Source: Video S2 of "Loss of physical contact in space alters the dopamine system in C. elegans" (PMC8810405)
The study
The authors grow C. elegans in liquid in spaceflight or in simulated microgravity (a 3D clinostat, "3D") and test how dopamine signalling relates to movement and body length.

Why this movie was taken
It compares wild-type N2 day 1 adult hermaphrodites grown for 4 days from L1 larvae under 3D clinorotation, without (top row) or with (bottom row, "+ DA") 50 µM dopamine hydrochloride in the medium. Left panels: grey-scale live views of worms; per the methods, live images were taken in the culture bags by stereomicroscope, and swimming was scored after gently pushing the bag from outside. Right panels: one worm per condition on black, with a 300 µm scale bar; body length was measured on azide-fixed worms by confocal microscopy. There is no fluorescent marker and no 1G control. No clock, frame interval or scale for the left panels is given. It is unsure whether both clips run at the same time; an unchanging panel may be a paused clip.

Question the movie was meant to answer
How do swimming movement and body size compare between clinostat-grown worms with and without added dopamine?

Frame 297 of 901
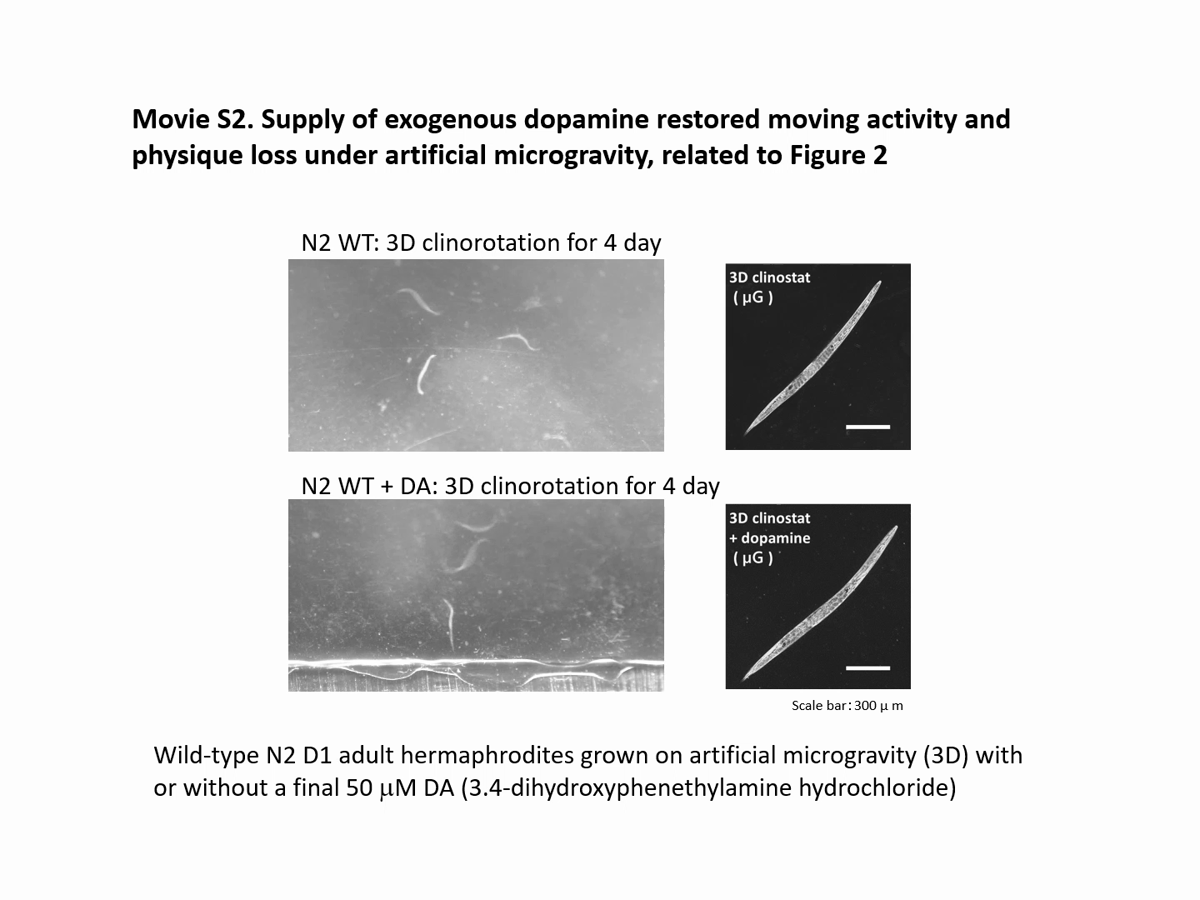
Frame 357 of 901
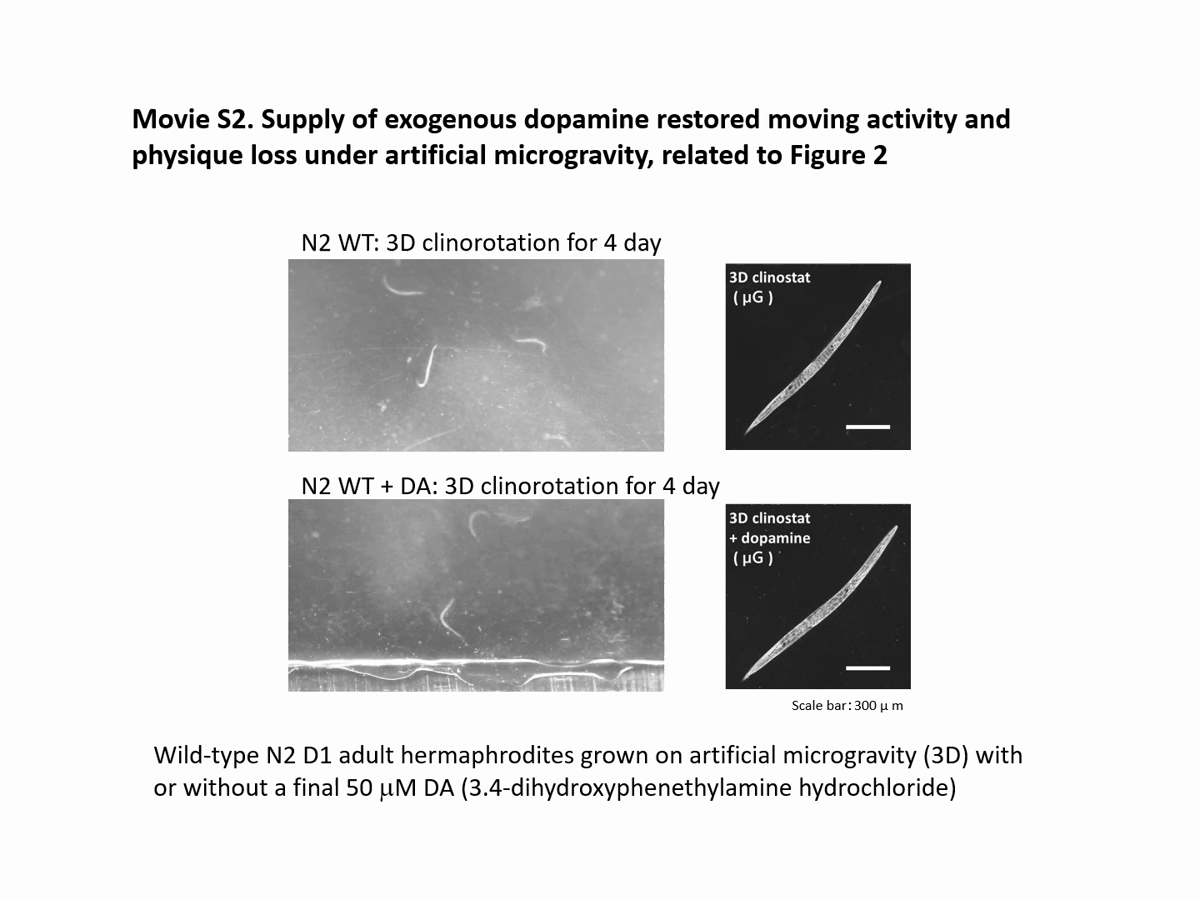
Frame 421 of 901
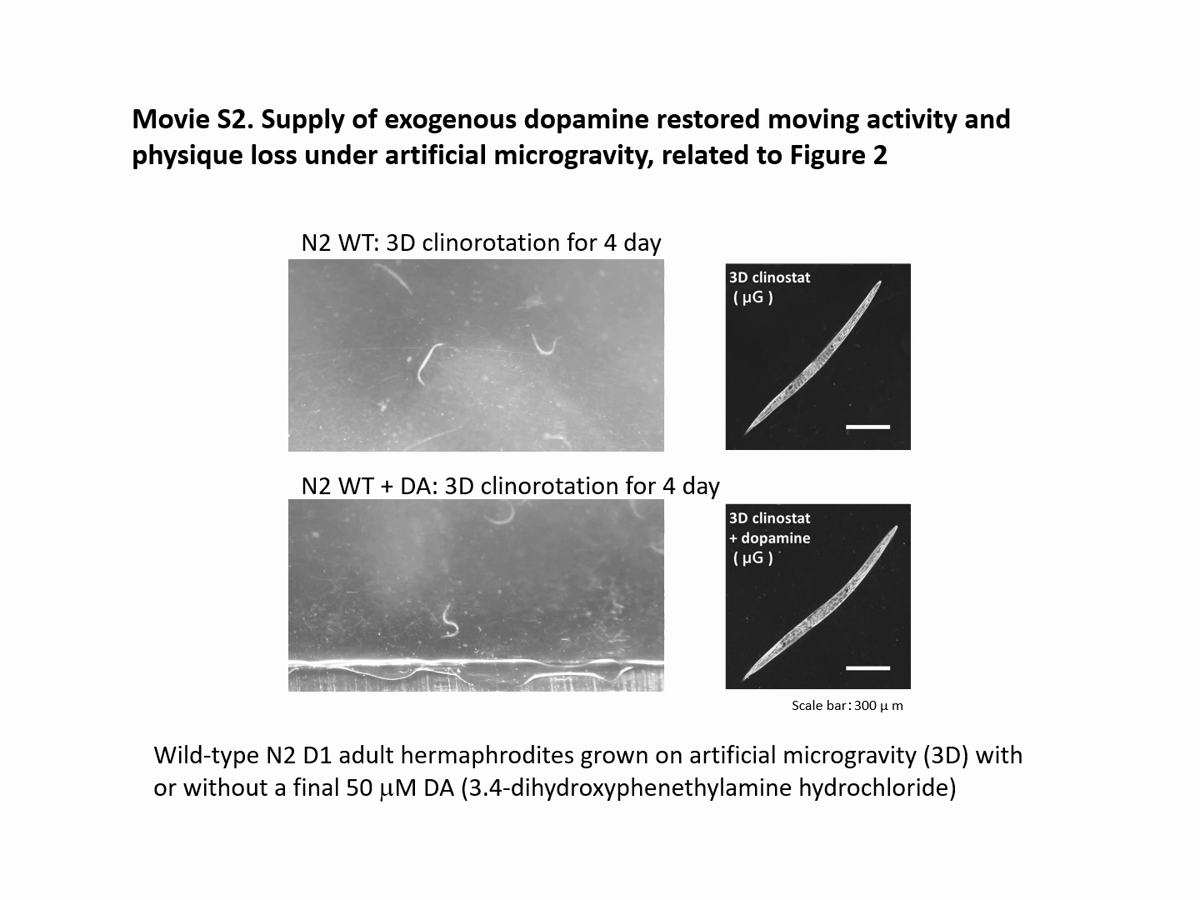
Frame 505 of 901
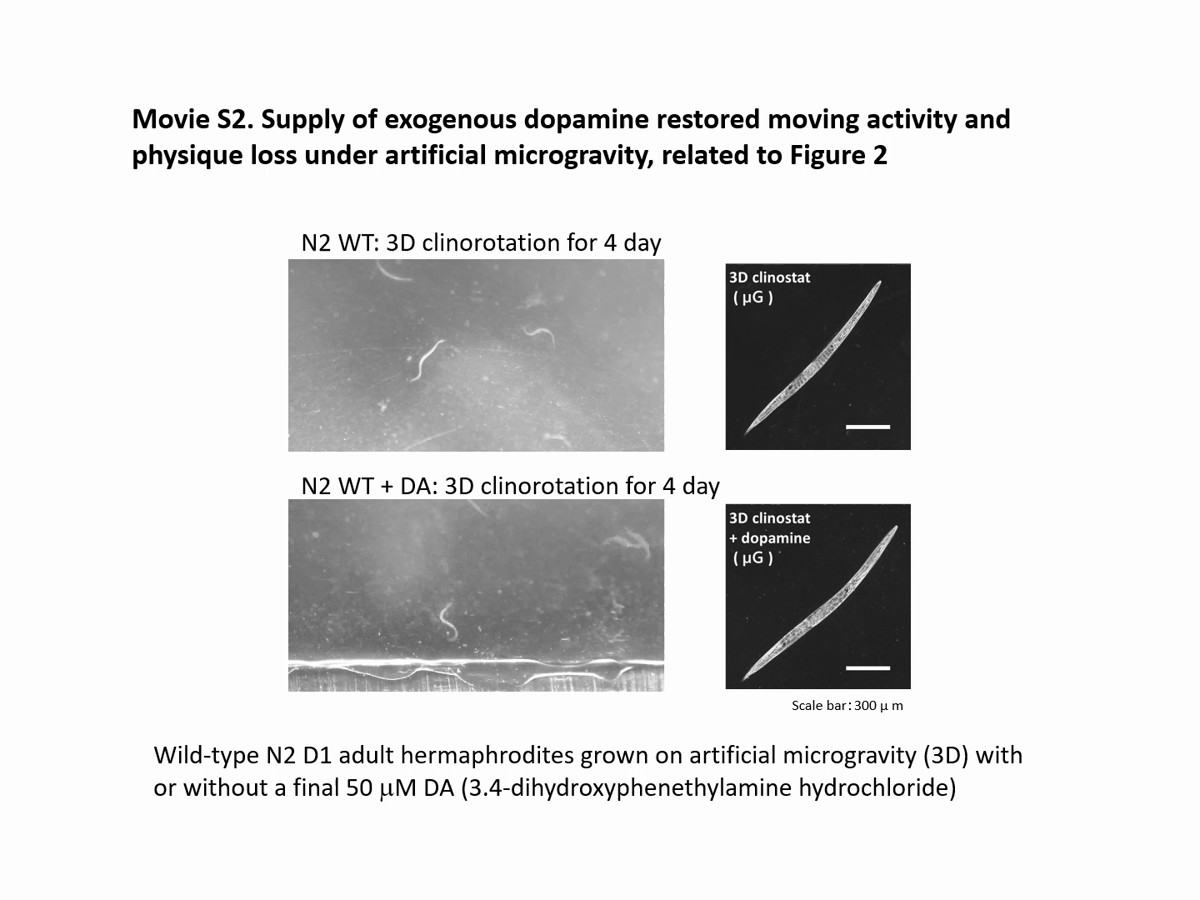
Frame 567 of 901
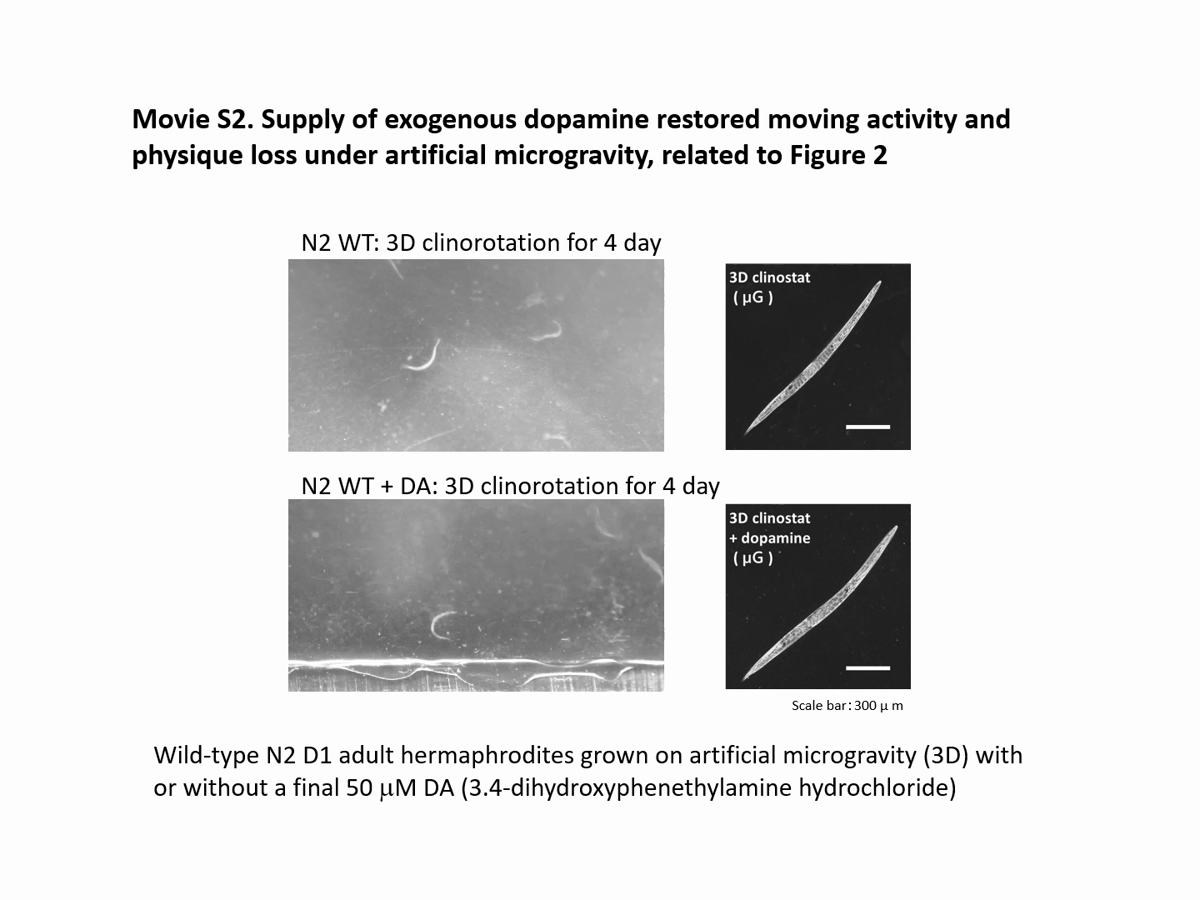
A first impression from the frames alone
Reversible change from fast C-shaped swimming to slow, tight S-shaped bending in one treated worm. Seen (notes and frames): this worm starts at about 12 frames per cycle, pauses, then spends a long spell at about 40-45 frames per cycle. In that spell it makes hooked S-shapes, its body looks compact and it hardly advances (335, 386, 412-515). It returns to whole-body C-strokes at about 19 and then 14 frames per cycle and travels along the edge. Rate, waveform and progress change together, while companions in the same bag stay fast. Established knowledge: higher mechanical load lowers bend rate and wavelength, and monoamines control swim/crawl transitions. Inference: the worm may have entered a second gait state in liquid, triggered by film contact, by added dopamine or by a spontaneous change in arousal. The roughly threefold ratio with little time between the two rates looks more like a switch than fatigue. Foreshortening could exaggerate the tight bends.

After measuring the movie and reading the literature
Worm's rear stays bent while its front swings
One dopamine-treated swimming worm slowed down and held its rear in a curve while its front kept bending, then gradually swam normally again; one untreated worm in the same movie had a similar, less clear-cut spell, so added dopamine does not seem to be required.

The tests that would settle the cause cannot be run on this movie: there is no activity marker, second view, depth, clock or head label. What follows describes behaviour in two measured worms.

The first reader saw a dopamine-treated worm slow, fold into S-shapes, stop advancing and later swim off. That is real. Its midline was tracked. It began at 12-16 frames per cycle, slowed to 22-36 from about frame 117, paused near 280-320, and then took 34-68. Slowing therefore began well before the stated frame 285.

Measurement changes what the S-shape means. In fast swimming, bends reach the rear within about 6 frames. At 350-520 they fade near mid-body, with correlation to the front 0.74 at segment 12 but 0.20 at segment 8. The rear third keeps one sign of bend while the front swings harder than usual. The S is a held rear curve joined to a moving front. Crawling would need a wave along the whole body (established knowledge).

The rate is not confined to two values: recovery runs roughly 26, 20, 20, 18, 16, 18, 14, 12. Nor do all features change together, because at 140-275 the worm was slow yet its rear still followed the front (r 0.80). Both facts count against a single switch.

Playback is not the cause: a companion cycled every 12-14 frames during the pause. Projected length fell about 15%, so tilt may contribute.

Added dopamine does not seem to be required, on the strength of one worm. The untreated top-left worm had a still middle and rear with slow front bends at 335-525, then swam away. Its pattern is less clean: correlation with the front was 0.23 at segment 8 but 0.60 at segment 4, and its mid-body was nearly straight. A Video S4 worm stayed bent without recovering (by eye). Automated hits also occurred in mutant, bead and 1G panels, unchecked, so nothing is claimed about treatment.

The likeliest account is a temporary low-activity spell. Soft contact of the rear with film or debris is a serious, untested rival; the rear bend's reversal near frame 348 argues only against rigid pinning.

The paper scores vigorous swimmers after a push and does not report this (Figs 2, 3, 5, 6). The elements are known: swim attenuation with an active head and still tail, quiescence in liquid and bends ending before mid-body in crawling. What is left is one clear and one partial example. The gait-switch reading is not supported.

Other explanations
1. Rear resting on or lightly stuck to film or debris (about 0.30). For: stationary, sharp image, debris near both worms. Against: the rear bend changed sign near frame 348 and the rear end moved slowly, so not rigidly pinned. Soft contact was not tested.
2. Swim-to-crawl gait switch (about 0.07). For: slow, short-looking bends. Against: no full-body travelling wave, no progress, and intermediate rates on entry (24-36) and recovery (26, 20, 18, 16, 14) instead of two clusters. No wavelength-frequency cluster test was run.
3. Added dopamine as trigger, such as a mild swimming-induced paralysis (about 0.03 as the sole cause). Against: 1 untreated worm had a similar spell and DA companions swam fast. An effect of DA on how often it happens is untested.
4. Tilt of C-shaped bends out of the image plane (about 0.05 as the whole cause). For: about 15% shorter projection. Against: one-signed rear bend and lost correlation. No depth data.
5. Playback fault: excluded by the companion at 285-311.

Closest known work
Nearest: PMC4102393 (CeleST, passages opened). It measures swim 'Attenuation', where 100% means the head was active but the tail did not move, and notes that swimming changes over short times. Same medium and same measure. Left as new: one timed episode with a held, sign-changing rear bend and graded return; I saw none in the passages read.
PMC2834598 (passages opened): swimming alternates with quiescence, which is scored irrespective of nose or head movement. Posture not described in those passages.
PMC7014571 (passages opened): bends ending before mid-body ('head-casts') in crawling; they are faster than propagated bends, here they are slow and large.
PMC5780042 (passages opened): neck inhibition slows the head while the tail runs faster; here the rear is held.
PMC6736843 (opening only): RIS stops locomotion while posture is kept; an untested mechanism.
PMC4065251 (opening only): dopamine-dependent swimming-induced paralysis.

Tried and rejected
The claim that rate and propagation change together was dropped: the DA worm was slow at 140-275 with the rear still following (r 0.80). Tracking of the stationary Video S4 worm jumped to another animal near frame 430; later frames were judged by eye. An automated still-end/moving-end scan recovered the DA worm (3 windows, 381-461) and the untreated worm, but also hit S4 1G (1 of 27 windows), S3 N2 (9 of 29), S3 dop-3 (8 of 37), S4 3D (7 of 44) and S4 beads (4 of 14). Hits were not checked by eye and windows are not animals, so no claim about treatment, gravity or genotype is made. Similar timing in the two rows (about 280-540) is unexplained and taken as chance. The right companion's region spectrum was dominated by slow change and not used.

